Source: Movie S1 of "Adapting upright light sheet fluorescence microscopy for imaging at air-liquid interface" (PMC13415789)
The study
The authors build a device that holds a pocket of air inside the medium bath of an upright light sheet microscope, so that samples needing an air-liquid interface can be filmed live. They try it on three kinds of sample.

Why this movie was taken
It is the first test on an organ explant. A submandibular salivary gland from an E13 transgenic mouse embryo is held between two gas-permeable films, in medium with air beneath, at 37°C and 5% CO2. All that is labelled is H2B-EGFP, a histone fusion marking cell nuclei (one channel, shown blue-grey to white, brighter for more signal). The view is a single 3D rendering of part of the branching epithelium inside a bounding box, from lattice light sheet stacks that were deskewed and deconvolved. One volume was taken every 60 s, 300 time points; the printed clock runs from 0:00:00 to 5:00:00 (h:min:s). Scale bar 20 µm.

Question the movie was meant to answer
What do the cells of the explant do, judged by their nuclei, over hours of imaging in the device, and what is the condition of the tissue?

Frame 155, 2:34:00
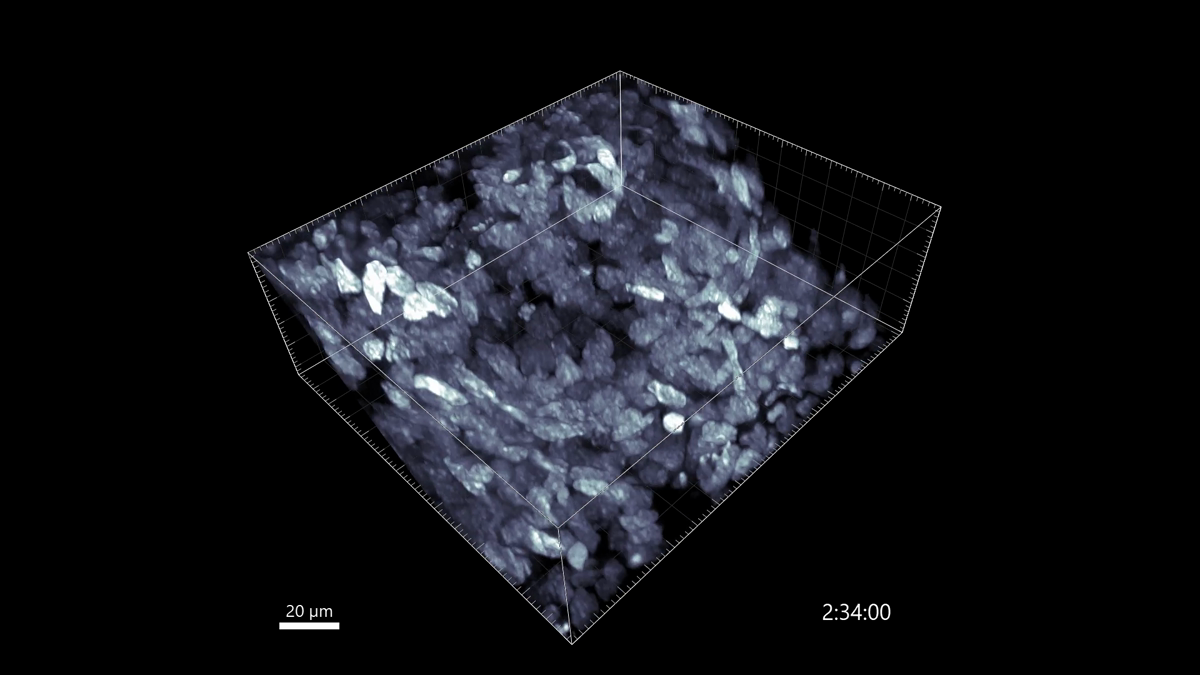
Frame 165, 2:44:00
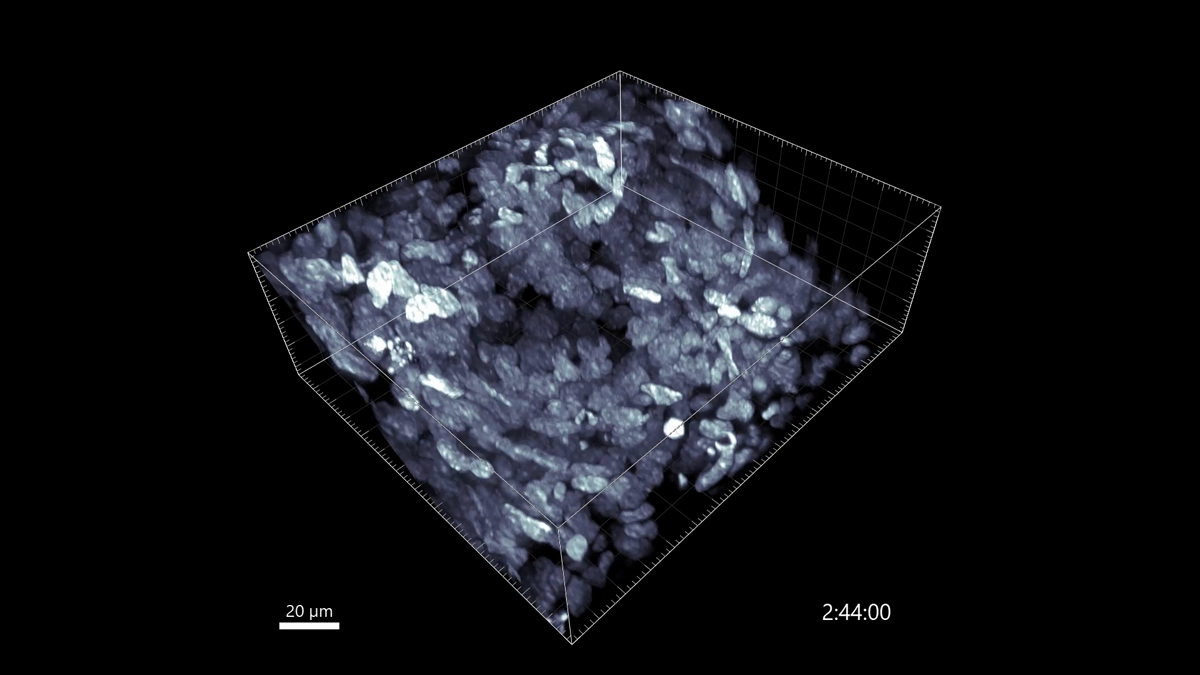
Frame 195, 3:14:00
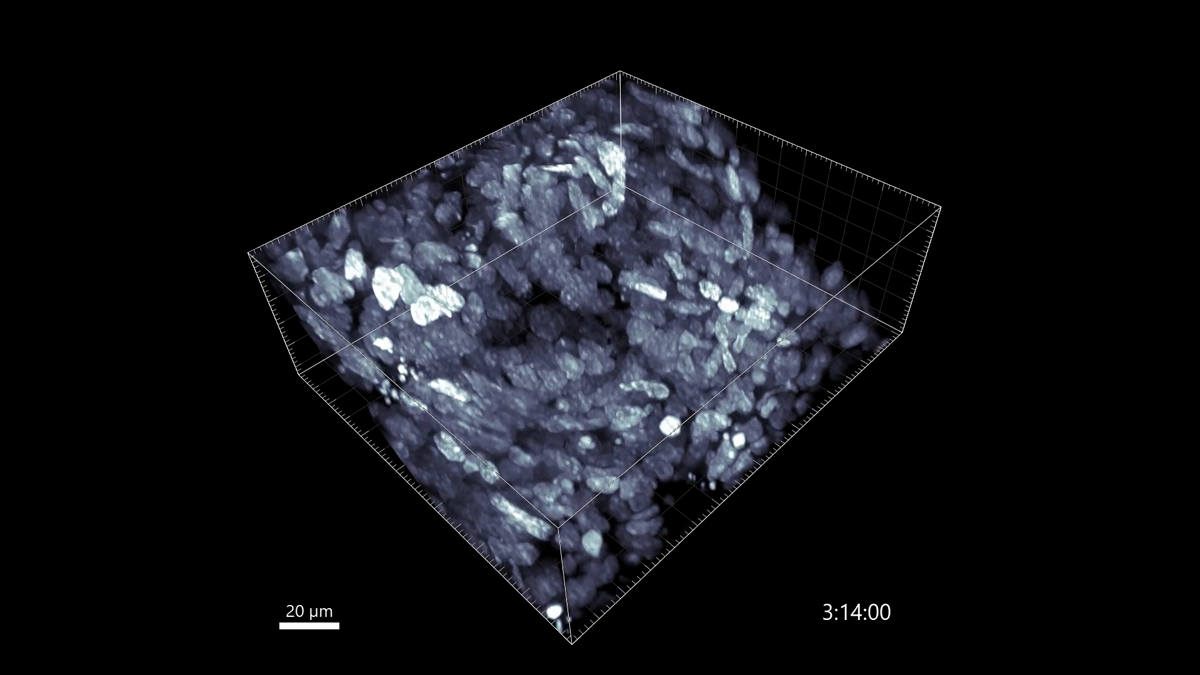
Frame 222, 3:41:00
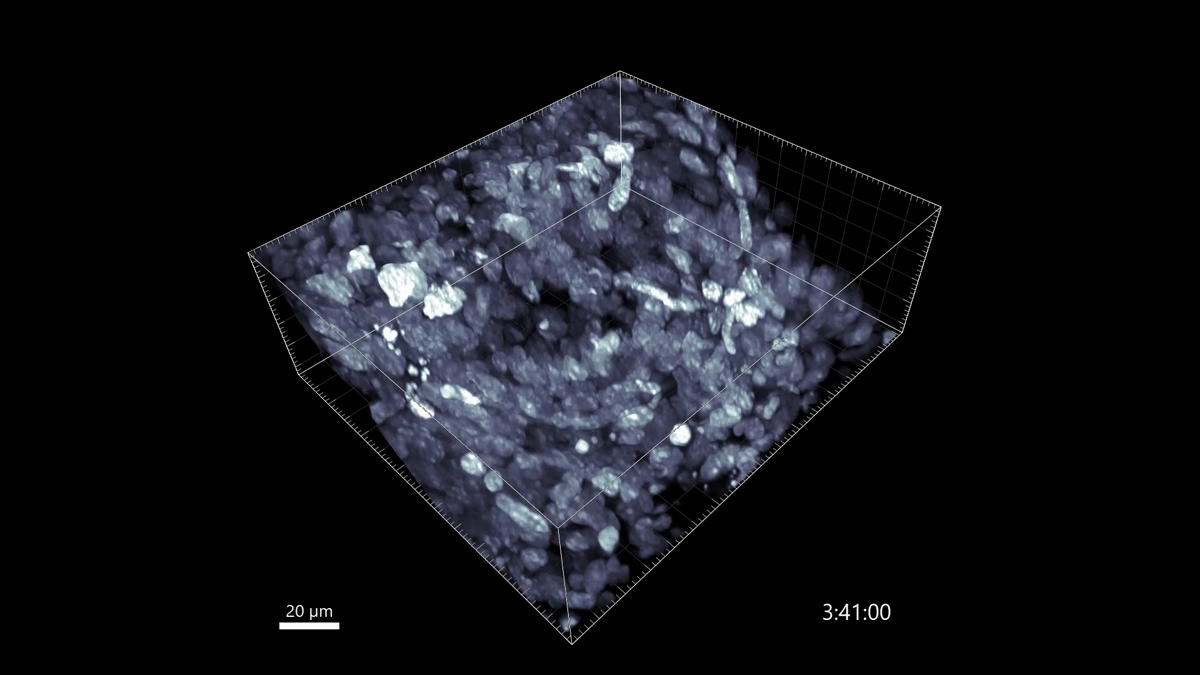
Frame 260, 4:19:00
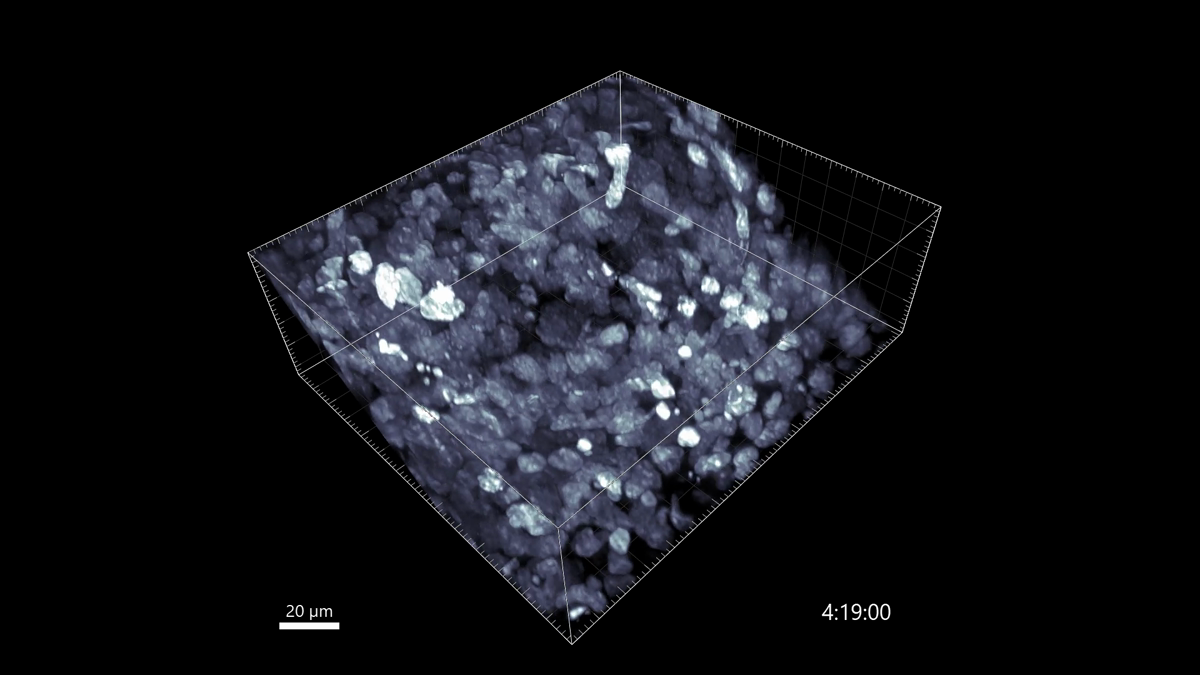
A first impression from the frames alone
One nucleus crosses the E13 explant at about 10-20 µm per minute while its neighbours stay put. Seen: a single bright, irregular nucleus takes a new position almost every minute from 3:31 to about 3:48. It reverses direction, touches a condensed body at 3:38-3:39 and leaves. By 3:42 it is a broad bean shape in the interior, where no such nucleus stood before. Established: epithelial and mesenchymal cells rarely move this fast, whereas amoeboid leukocytes can. Tissue macrophages are usually slower, so this pace is unexpected for an E13 gland. Inference: a resident or circulating myeloid cell is patrolling the tissue. The 60 s interval limits confidence that every position belongs to one cell.

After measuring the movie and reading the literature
Fast immune-like cell roams an embryonic salivary gland
In a cultured embryonic mouse salivary gland, one shape-changing nucleus travels at about 12 micrometres a minute while its neighbours barely move, and the paper's authors already describe such fast cells in this movie as immune cells clearing debris.

What cannot be tested comes first. Only histone is labelled and only one rendered view exists, so cell type and depth are unknown, and every speed is a lower bound. The claim concerns one nucleus in one movie.

The first reader saw a bright nucleus crossing an E13 salivary gland explant at 10-20 µm per minute. The pixels bear this out. In 10 of 10 distinct volumes from frame 212 to 223 a single compact object takes a new place, covering 136 µm in 11 minutes, 12.3 µm/min, with no other candidate within 69 µm. Single steps range from 3 to 25 µm/min. Of 54 other patches measured in the same field none exceeded 1.7 µm/min, though they creep by a median of 9.7 µm over 21 minutes. The view itself did not shift, and shuffled frame labels never produced as long a chain. The nucleus is soft: block, wedge and kidney shapes follow one another.

Three corrections. First, 62 of 301 frames repeat the previous volume while the clock runs on, and image change across the gaps matches two minutes. Second, the nucleus probably does not end in the interior but returns to the right edge by frame 233; this part is less secure because it overlaps bright nuclei at 224-227. Third, it is not the only fast object, but it is the fastest: 1 of 8 automatic tracks had a median above 10 µm/min, the other seven 3.3-5.3, of which I checked one by eye.

The best explanation is an amoeboid leukocyte, probably of the macrophage or monocyte line, since macrophages are present in this gland at E13.5. That is inference; a granulocyte is not excluded. 'Circulating' does not fit an explant, and 'patrolling' is not shown.

The finding is in the source paper. Its Results report rapid 3D migration of immune cells in Movie S1, removing debris, and stress their speed. Figure 2 and the supplement show no track or speed. This check adds a measured speed for one cell and a warning about repeated volumes.

One loose end: neither of two apparent contacts removed a body. One body stayed about an hour. At the other, a resident nucleus turned brighter and compact as the mover passed. With two cases, no depth and no chance control, this is an anecdote.

Movie S2 gave no convincing repeat, but its sparse viral label makes that weak evidence. The observation is real, correctly spotted and already reported: low interest.

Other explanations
1. Granulocyte or other leukocyte, about 0.3: the pace fits; a broad, single, often bean-shaped nucleus is seen, which does not exclude immature granulocytes (established knowledge). Untested.
2. Two movers stitched: under 0.05 for 212-223 (no other detection within 69 µm); about 0.2 for the loop to 233, because of overlap at 224-227 and a second mover from 224.
3. Stationary nuclei brightening in turn: about 0.02; shuffle test and sequential vanishing speak against it. One resident nucleus near (684,305) does brighten at 224, but it stays put and is not a track point.
4. Drift, stage jump or display scaling: under 0.01.
5. Epithelial or mesenchymal cell: about 0.05; 0 of 54 control patches exceeded 1.7 µm/min.
6. Cell drifting loose above or below the tissue: about 0.07; stops, reversals and shape changes argue against it, but depth is unknown.

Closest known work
PMC13415789 (opened, source): same movie, same behaviour, same immune reading; gives no speed, track or frame numbers. Left as new: only a measured lower-bound speed for one cell, and the repeated volumes. PMC8766464 (opened): CD11c-negative macrophages in mouse submandibular gland at E13.5 by flow cytometry; same candidate cell and stage, no motility. PMC5758709 (opened): yolk sac macrophage progenitors carried in blood at about 25-210 µm/s, declining by E12.5; different site and mode, and trans-tissue migration not quantified. PMC9512757, PMC6374076 (not opened, abstracts only): fetal macrophages in mouse testis and kidney.

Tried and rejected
Drift. Chance linking. Uniqueness as a fast cell (other movers exist), although it is the fastest of 8 automatic tracks. A late rise of fast cells: transient detections go from 0.3-0.5 per distinct frame in frames 31-150 to 2-2.8 after 211, but these include dying fragments, divisions and brightness changes, and frames 1-30 gave 1.4, so not claimed. Movie S2 as a repeat: inconclusive. Six literature searches gave no speed for fetal macrophages inside a mouse gland; that absence is weak.

